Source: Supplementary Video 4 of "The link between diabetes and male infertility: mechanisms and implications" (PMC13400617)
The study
The authors recruited 39 men, with or without diabetes and with semen classified as normal or abnormal by WHO criteria. They compared hormones, semen parameters, sperm apoptosis, DNA fragmentation and apoptosis-related genes and proteins.

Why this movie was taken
It is one of a set of recordings used to document semen samples and check how the men had been classified. It shows a human semen sample in one panel, in greyscale, without fluorescent markers. The paper calls the method phase-contrast microscopy, recorded with OCTAX EyeWare 2.2.2.318. The sample probably comes from a man in the abnormal semen group, but the donor, his diabetes status and any sample preparation are not stated for this file. The first and last frames show different arrangements of cells, so the field may have been moved. No clock or scale bar is visible in those frames; frame interval and real duration are not given.

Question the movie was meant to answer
What do the sperm and other contents of this sample look like, in number, shape and movement?

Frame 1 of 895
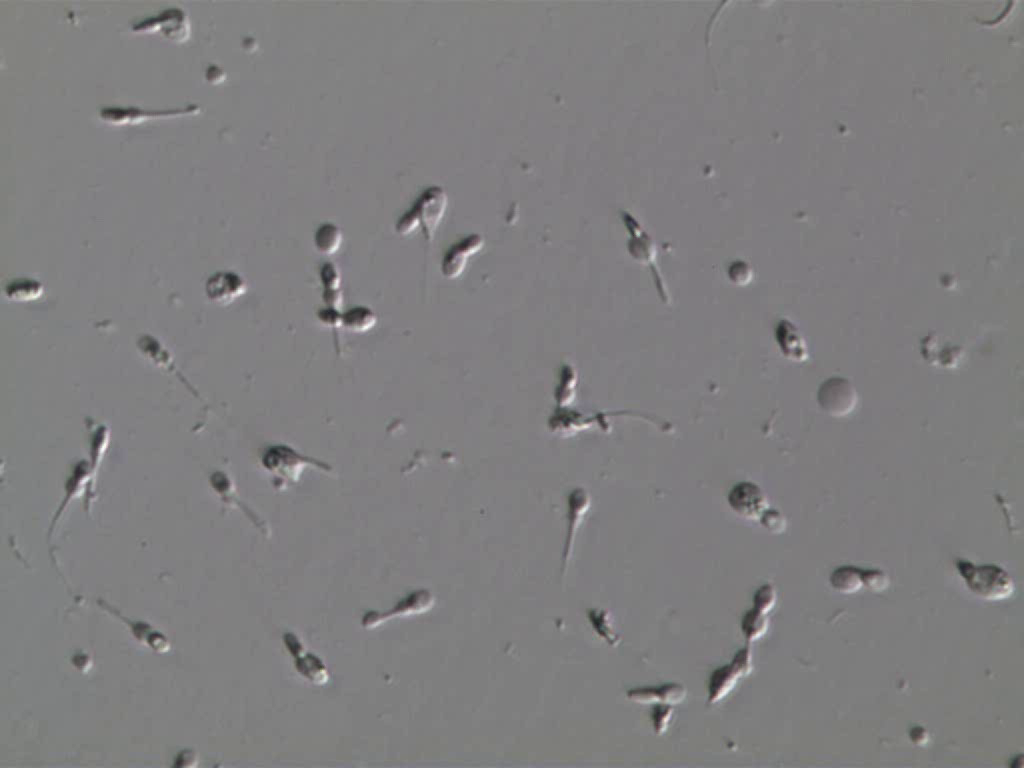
This is a human semen sample, a suspension that should be dominated by free-swimming sperm. A normal sperm has a smooth oval head carrying the condensed paternal DNA and acrosome, a slim midpiece packed with mitochondria, and a long flagellum bent by dynein motors sliding its microtubules. Late in spermatogenesis most of the cytoplasm is shed and taken up by Sertoli cells. The recording applies no treatment; it documents number, form and movement, to check how the donor was classified.

Here sperm assembly looks badly disturbed. Few cells show a plain head with a long tail. Many carry short, thick or knobbed tails, and others have bulky swellings at the neck or folded around the head, probably retained cytoplasm or coiled flagella. Such defects would be expected to weaken swimming, but one frame cannot show motility.

Round bodies lie among them. The granular one with a small sphere attached could be a leukocyte, an immature germ cell or a degenerating cell, while the smooth spheres may be swollen cells or cytoplasmic bodies. The paired ovals and short chains could be tailless or deformed sperm, but budding yeast is a possible alternative. Scattered granules and tail-like fragments suggest cell breakdown. Without a scale or stain, these identities remain tentative.

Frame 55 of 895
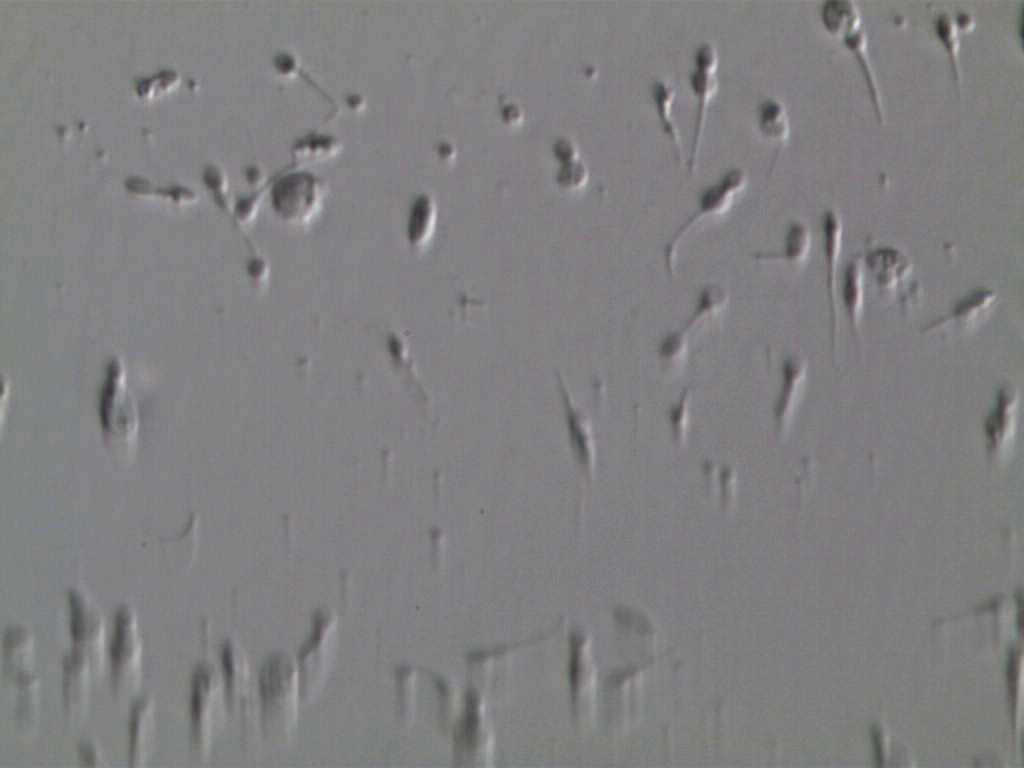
The sperm in these first fields are not swimming. Within each of the two fields held steady over this interval, heads and tails keep their positions and angles, with no visible flagellar beat and only a slight shared drift. The arrangements change because the operator moved to new areas, and the vertical smearing in the current frame is that movement, not swimming.

The second and third fields hold the same malformed cells, so the defect runs through several areas rather than one patch. Several cells show an oval head, a rounded bulge at the neck and a thin tail, some ending in a knob, probably a coiled tip. This makes deformed sperm with retained cytoplasm likelier than yeast for many of the paired ovals.

Even sperm with fairly long, straight tails stay still, so visible shape alone does not explain the immotility. Dead cells, failed ATP supply, axonemal defects, sticking to the glass or an aged or fixed sample are all possible; a viability stain would separate dead from paralysed sperm.

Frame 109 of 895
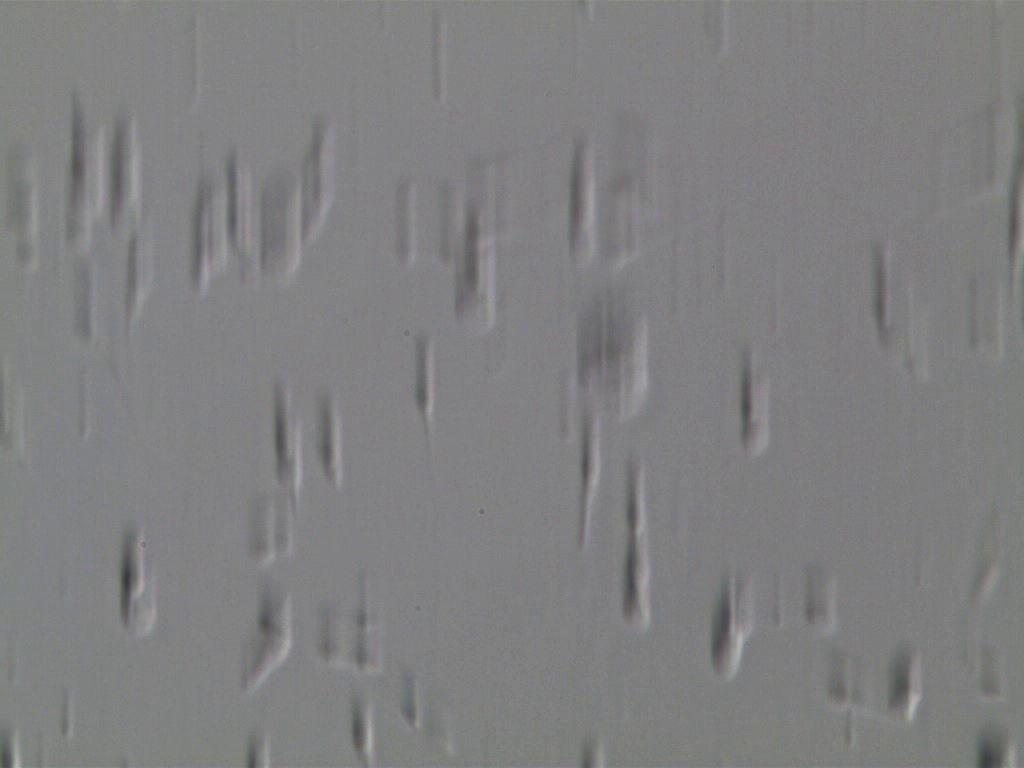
The sperm stay immotile through another stretch in which the field is held still. Heads, bent tails and even the isolated curved fragment, probably a piece of flagellum, keep their shape and place while only the focus changes. One short, thin filament beside the lower cell group does tilt from nearly flat to oblique. If that is Brownian tumbling, the medium is still fluid there and the stillness belongs to the cells; a bacterium is another possibility.

Sharper focus also clarifies the swollen forms. One cell has a dense, pointed tip set into a round, granular body, and another has a small knob on a large oval sac with internal granules. These fit elongating spermatids released too early, or sperm that kept much of their cytoplasm, pointing to failed late spermatogenesis. Smooth paired spheres nearby still resemble budding yeast, so I would keep that option open.

The operator then moves the field again, so the final smearing is not swimming.

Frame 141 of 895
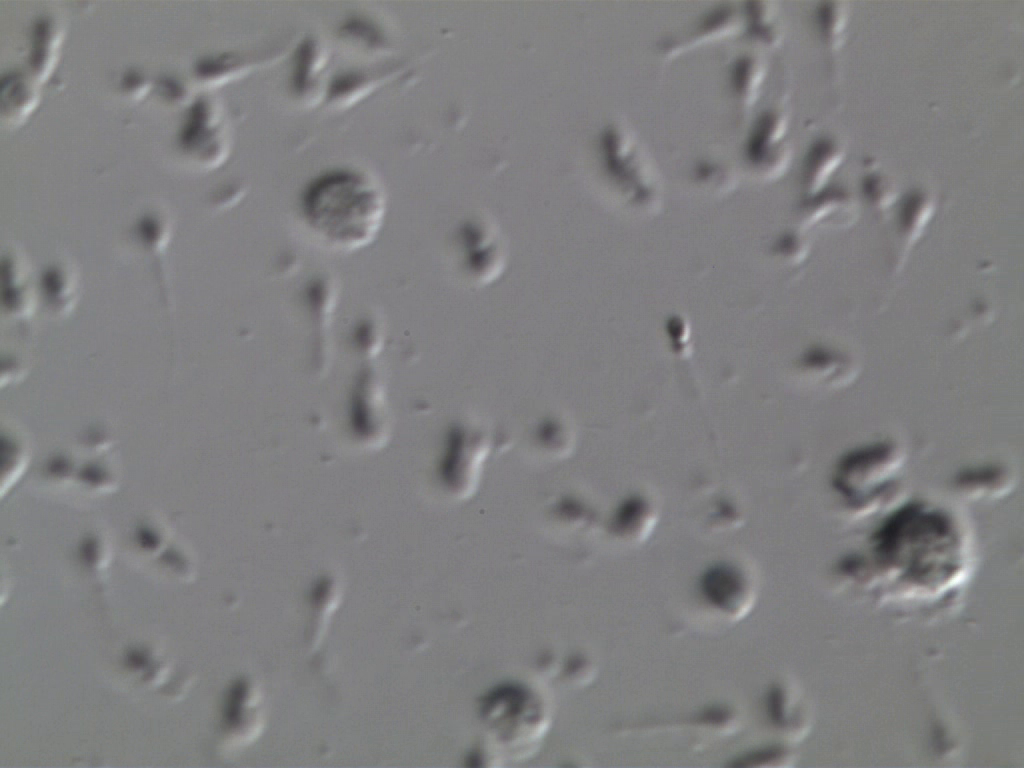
At least one sperm in this sample is moving. This cell lies at a different depth from the rest: it was a blur that shifted and changed outline while the other cells were sharp, and it came into focus as they blurred. Measured against its still neighbours, it creeps head-first by one to two head lengths and its tail swings from oblique to nearly straight down and back to oblique. That fits a weakly beating flagellum, and so live dynein and some ATP, although passive tumbling is not excluded. It has a compact head, a small neck bulge and a long thin tail, a more normal build than most here.

The other sperm keep their tail angles, probably because they have settled on the glass, dead or paralysed.

A large, dark granular mass with adhering fragments comes into view as the field shifts. It may be a macrophage or a clump of degenerating cells.

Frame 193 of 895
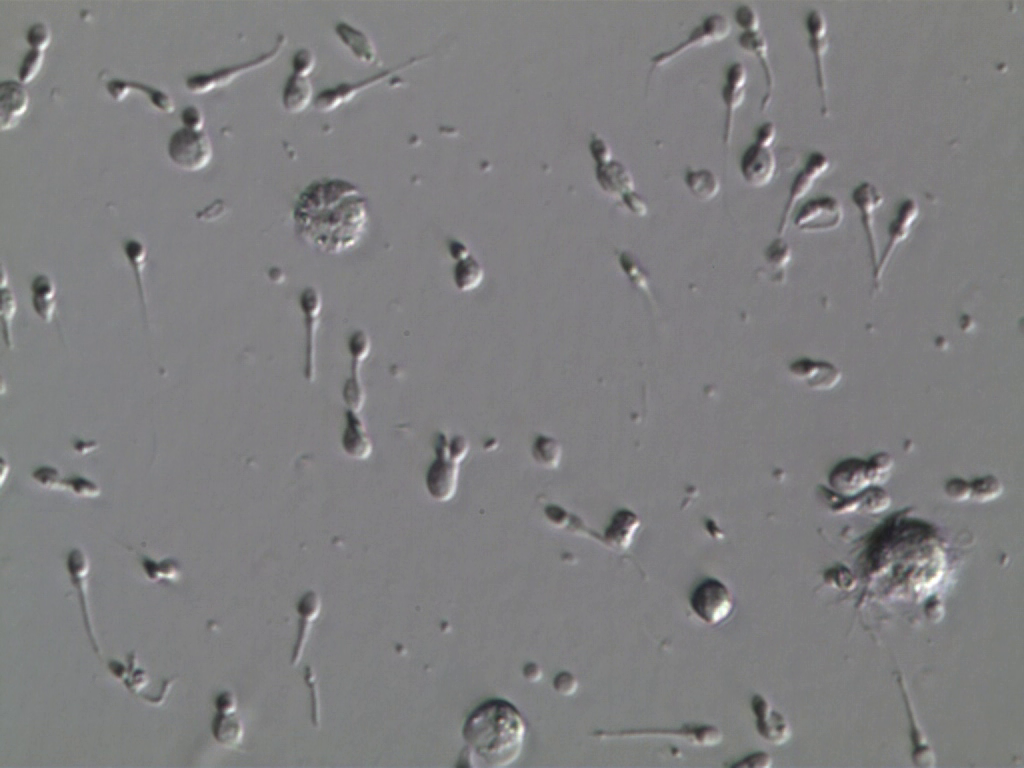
One sperm is actively swimming, though weakly. It advances head-first by two to three head lengths while its head and front tail rock repeatedly between oblique and nearly vertical, and the neighbouring cells hold their angles. Repeated rocking with net advance is what a beating flagellum produces, so the passive tumbling I left open in the last note is now unlikely, and this cell must still have working dynein and ATP. A second, malformed sperm near the opposite side of the field creeps steadily along its own axis, by about one head length against a still neighbour, with its swollen end leading and a fine filament trailing; at the end it rolls from oblique to nearly level. A very weak beat is possible, though slow passive drift of an unattached cell is not excluded.

Most other sperm remain still. In sharper focus, several show a small head on a large granular sac, or a loop that looks like a flagellum coiled inside a membrane. This supports failed cytoplasm shedding, although osmotic swelling can also coil tails.

The dark mass carries a fringe of fine filaments. They may be sperm tails stuck to, or being engulfed by, a macrophage; bacteria or debris are alternatives.

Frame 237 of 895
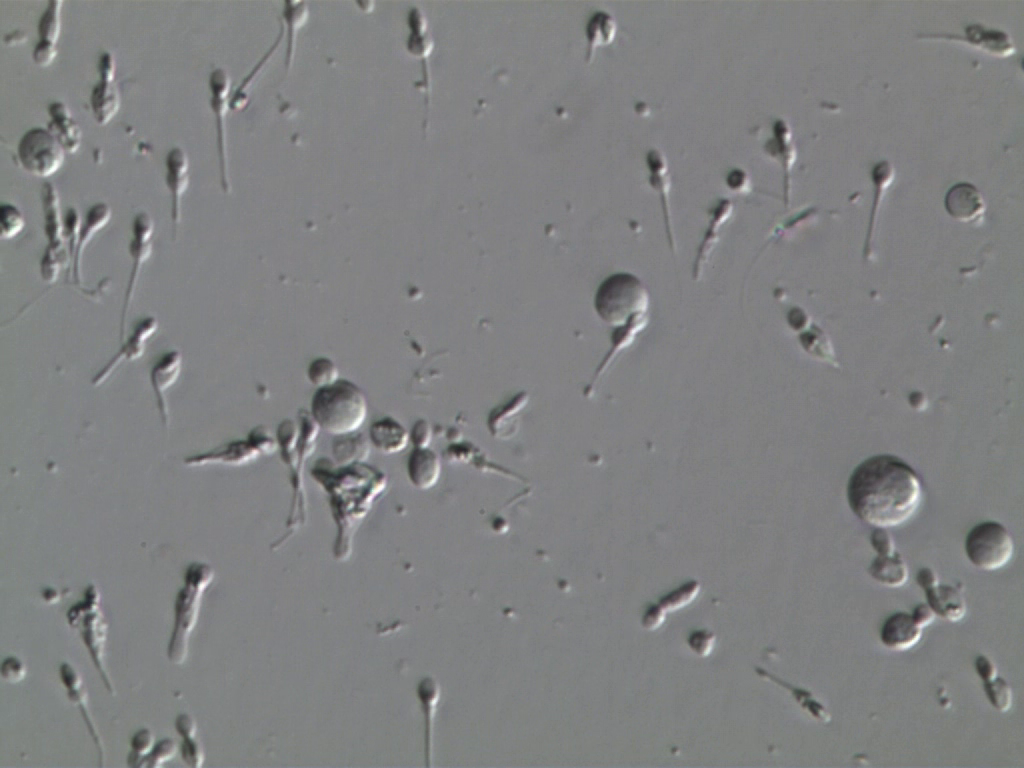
The sperm in the new area show no clear progress while it is held still; tails keep their angles, and small changes in a curled tail end beside a round cell could be a flicker or focus. When the operator moves sideways, a large round cell, a neighbouring sphere and nearby deformed cells keep the same arrangement. This supports settling or sticking to the glass, though it cannot tell dead cells from paralysed ones. One long-tailed sperm looks smeared against sharp neighbours as the new area appears, so it may be moving, but one view cannot prove that.

Sperm heads serve as a ruler: the largest round cells are about three head lengths across, a size fitting spermatocytes or leukocytes. Smaller ones could be round spermatids, which would suit failed sperm maturation; a peroxidase stain would identify many leukocytes.

An angular mass, round cells and mostly immotile sperm lie clustered. This mixture suggests nonspecific aggregation rather than antibody-driven agglutination of motile sperm.

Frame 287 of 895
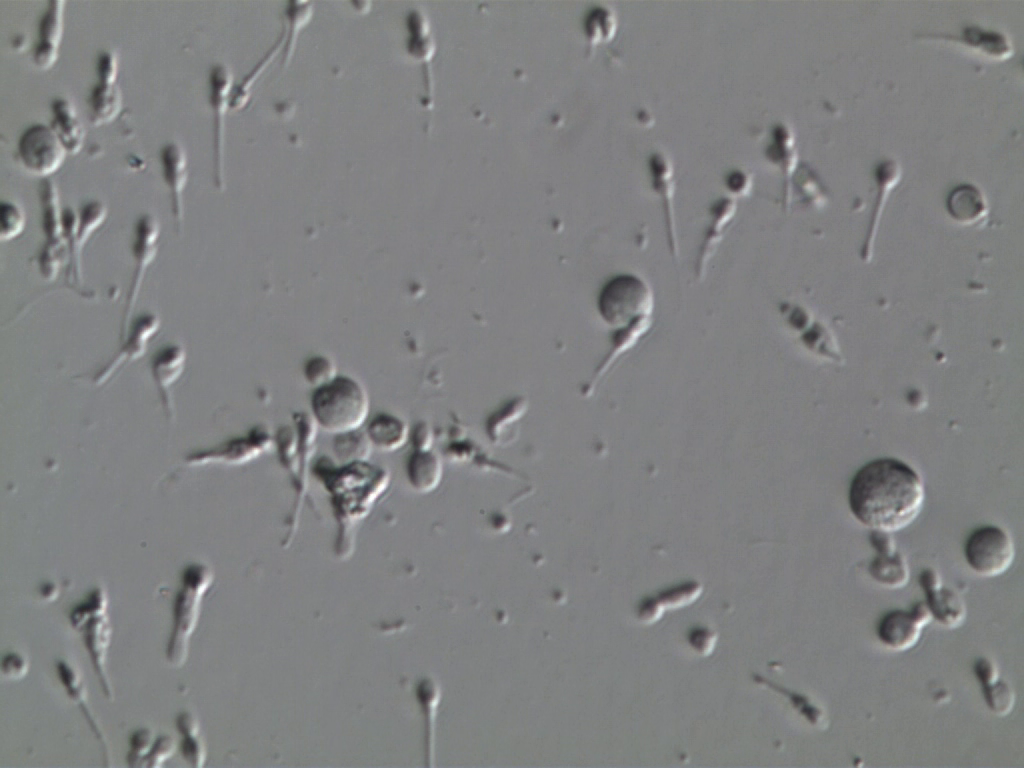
The long-tailed sperm that I could only suspect of moving is very probably alive, and it beats without getting anywhere. Beside the same immotile neighbour, it swings from oblique to almost level, blurs, then tilts the opposite way, yet stays within about a head length or two of where it began. Andrologists call this non-progressive motility. When focus shifts, its small head and thin tail sharpen as the settled cells blur, so it probably lies at another depth, free of the glass. Its dynein motors must have some ATP, but the beat may be too weak or asymmetric to propel it; a tail caught at one point is an alternative.

Around it, malformed sperm and round cells keep their places and angles. Fine granules between them shift individually, as Brownian motion would do, so the fluid is not gelled. The immobility therefore belongs to the sperm or their attachment, and the living sperm argues against a fixed sample.

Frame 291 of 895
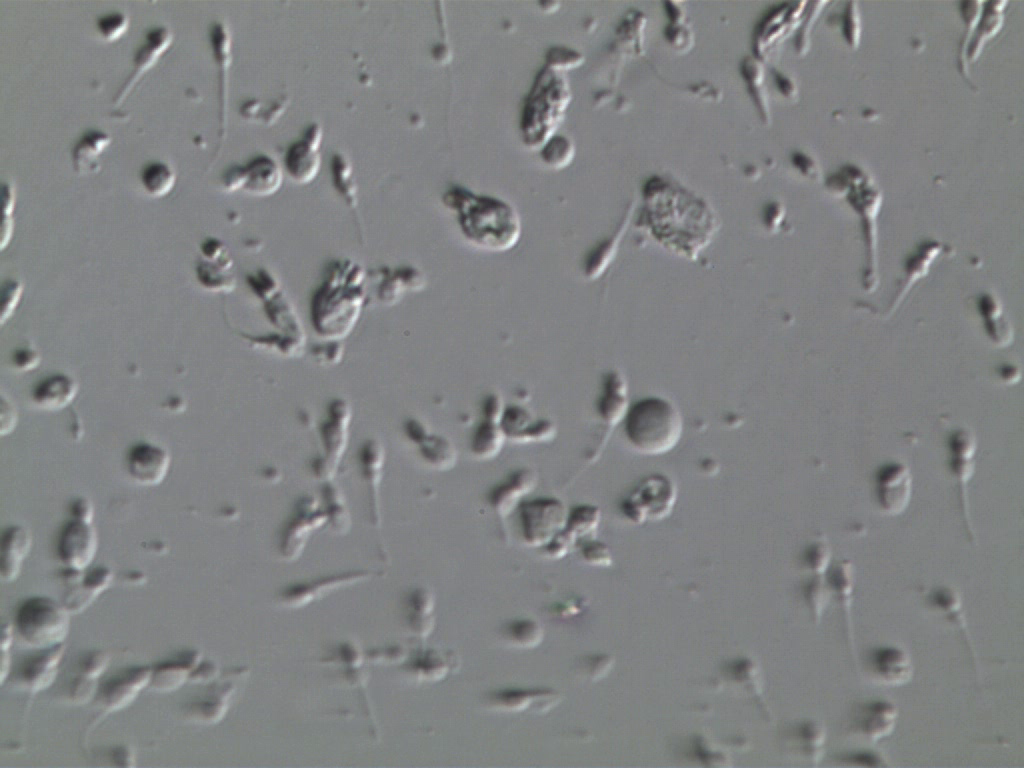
This new area holds a denser mixture of malformed sperm, rounded cells and debris, so the sample is unevenly distributed but the same maturation defects recur. The operator swept across the slide between the two views. No cell can be followed from the last area, and this interval says nothing about motility, including that of the weakly beating sperm.

One cell is informative: a large oval sac, several head lengths long, has a bundle of short, dense rods crowded at one end. It may be a group of elongating spermatids sharing one cytoplasm. In the testis, sister spermatids are joined by cytoplasmic bridges, and widening of those bridges can merge them into a multinucleate cell. A macrophage that has engulfed sperm heads, or stuck debris, would look similar; a nuclear stain would help distinguish these.

Elsewhere, a sperm's tail reaches a ragged granular mass. The contact could be adhesion, early engulfment or chance overlap. Small heads on bulky sacs again fit retained cytoplasm.

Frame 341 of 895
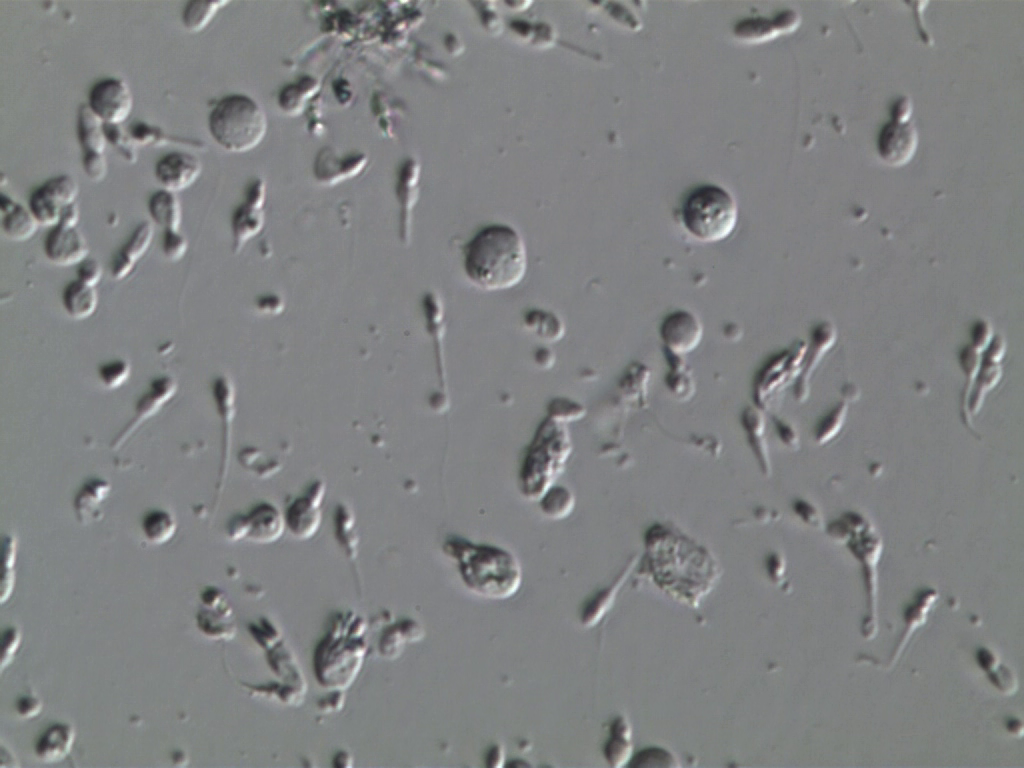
At least one sperm here still makes force. Near a tight group of motionless, deformed cells, a spindle-shaped sperm tilts back and forth between nearly upright and oblique, and shifts about two head lengths relative to them, more than drift would give. A weak flagellar beat is the likeliest cause, implying working dynein and some ATP. Nearly all other cells keep their spacing and angles as the operator moves along the slide.

One immotile sperm makes me revise my idea that tail knobs are coiled tips: its fine flagellum continues past the knob. The knob sits where a thick front section becomes a thin tail, so it may be retained cytoplasm displaced along the flagellum, or a membrane swelling from osmotic damage.

The sperm touching the ragged granular mass stays attached and is not visibly drawn in. A fine filament leaves its opposite end, so I am no longer sure that its tail makes the contact.

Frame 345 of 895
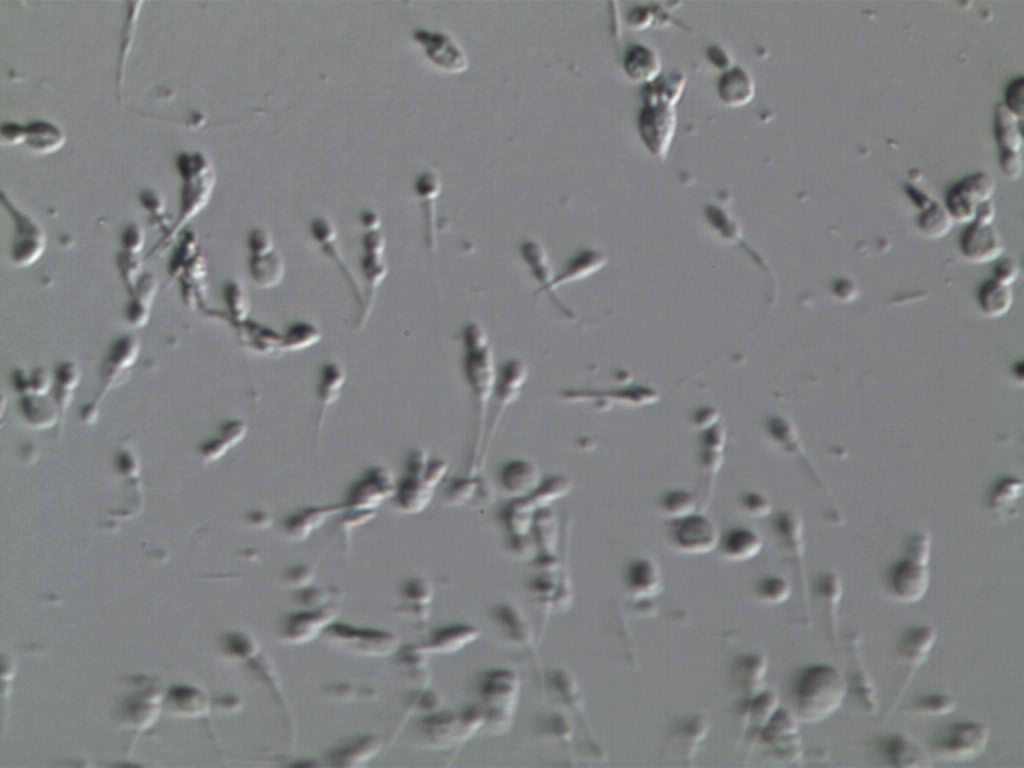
The sperm in the adjoining area are more numerous, and many have a recognisable head and thin flagellum, so sperm formation here is variable rather than uniformly failed. One sperm with a swollen neck trails a fine curved flagellum several head lengths long: its axoneme could be built even though cytoplasm was probably retained. Other cells still carry bulky neck sacs or chains of swellings.

The operator swept sideways, but a chain of joined, swollen cells and its neighbours remain in view and kept their arrangement. This supports settling or attachment to the glass. The spindle-shaped sperm has left the field, and the new area has been held too briefly to judge motility.

Several sperm converge on a granular strand, and two tails meet at one rounded body. This probably reflects sticking to debris or dying cells, as in nonspecific aggregation, though chance overlap is possible. The doubled cells in the lower part are probably a frame-blending effect, so I would not count them as malformed.

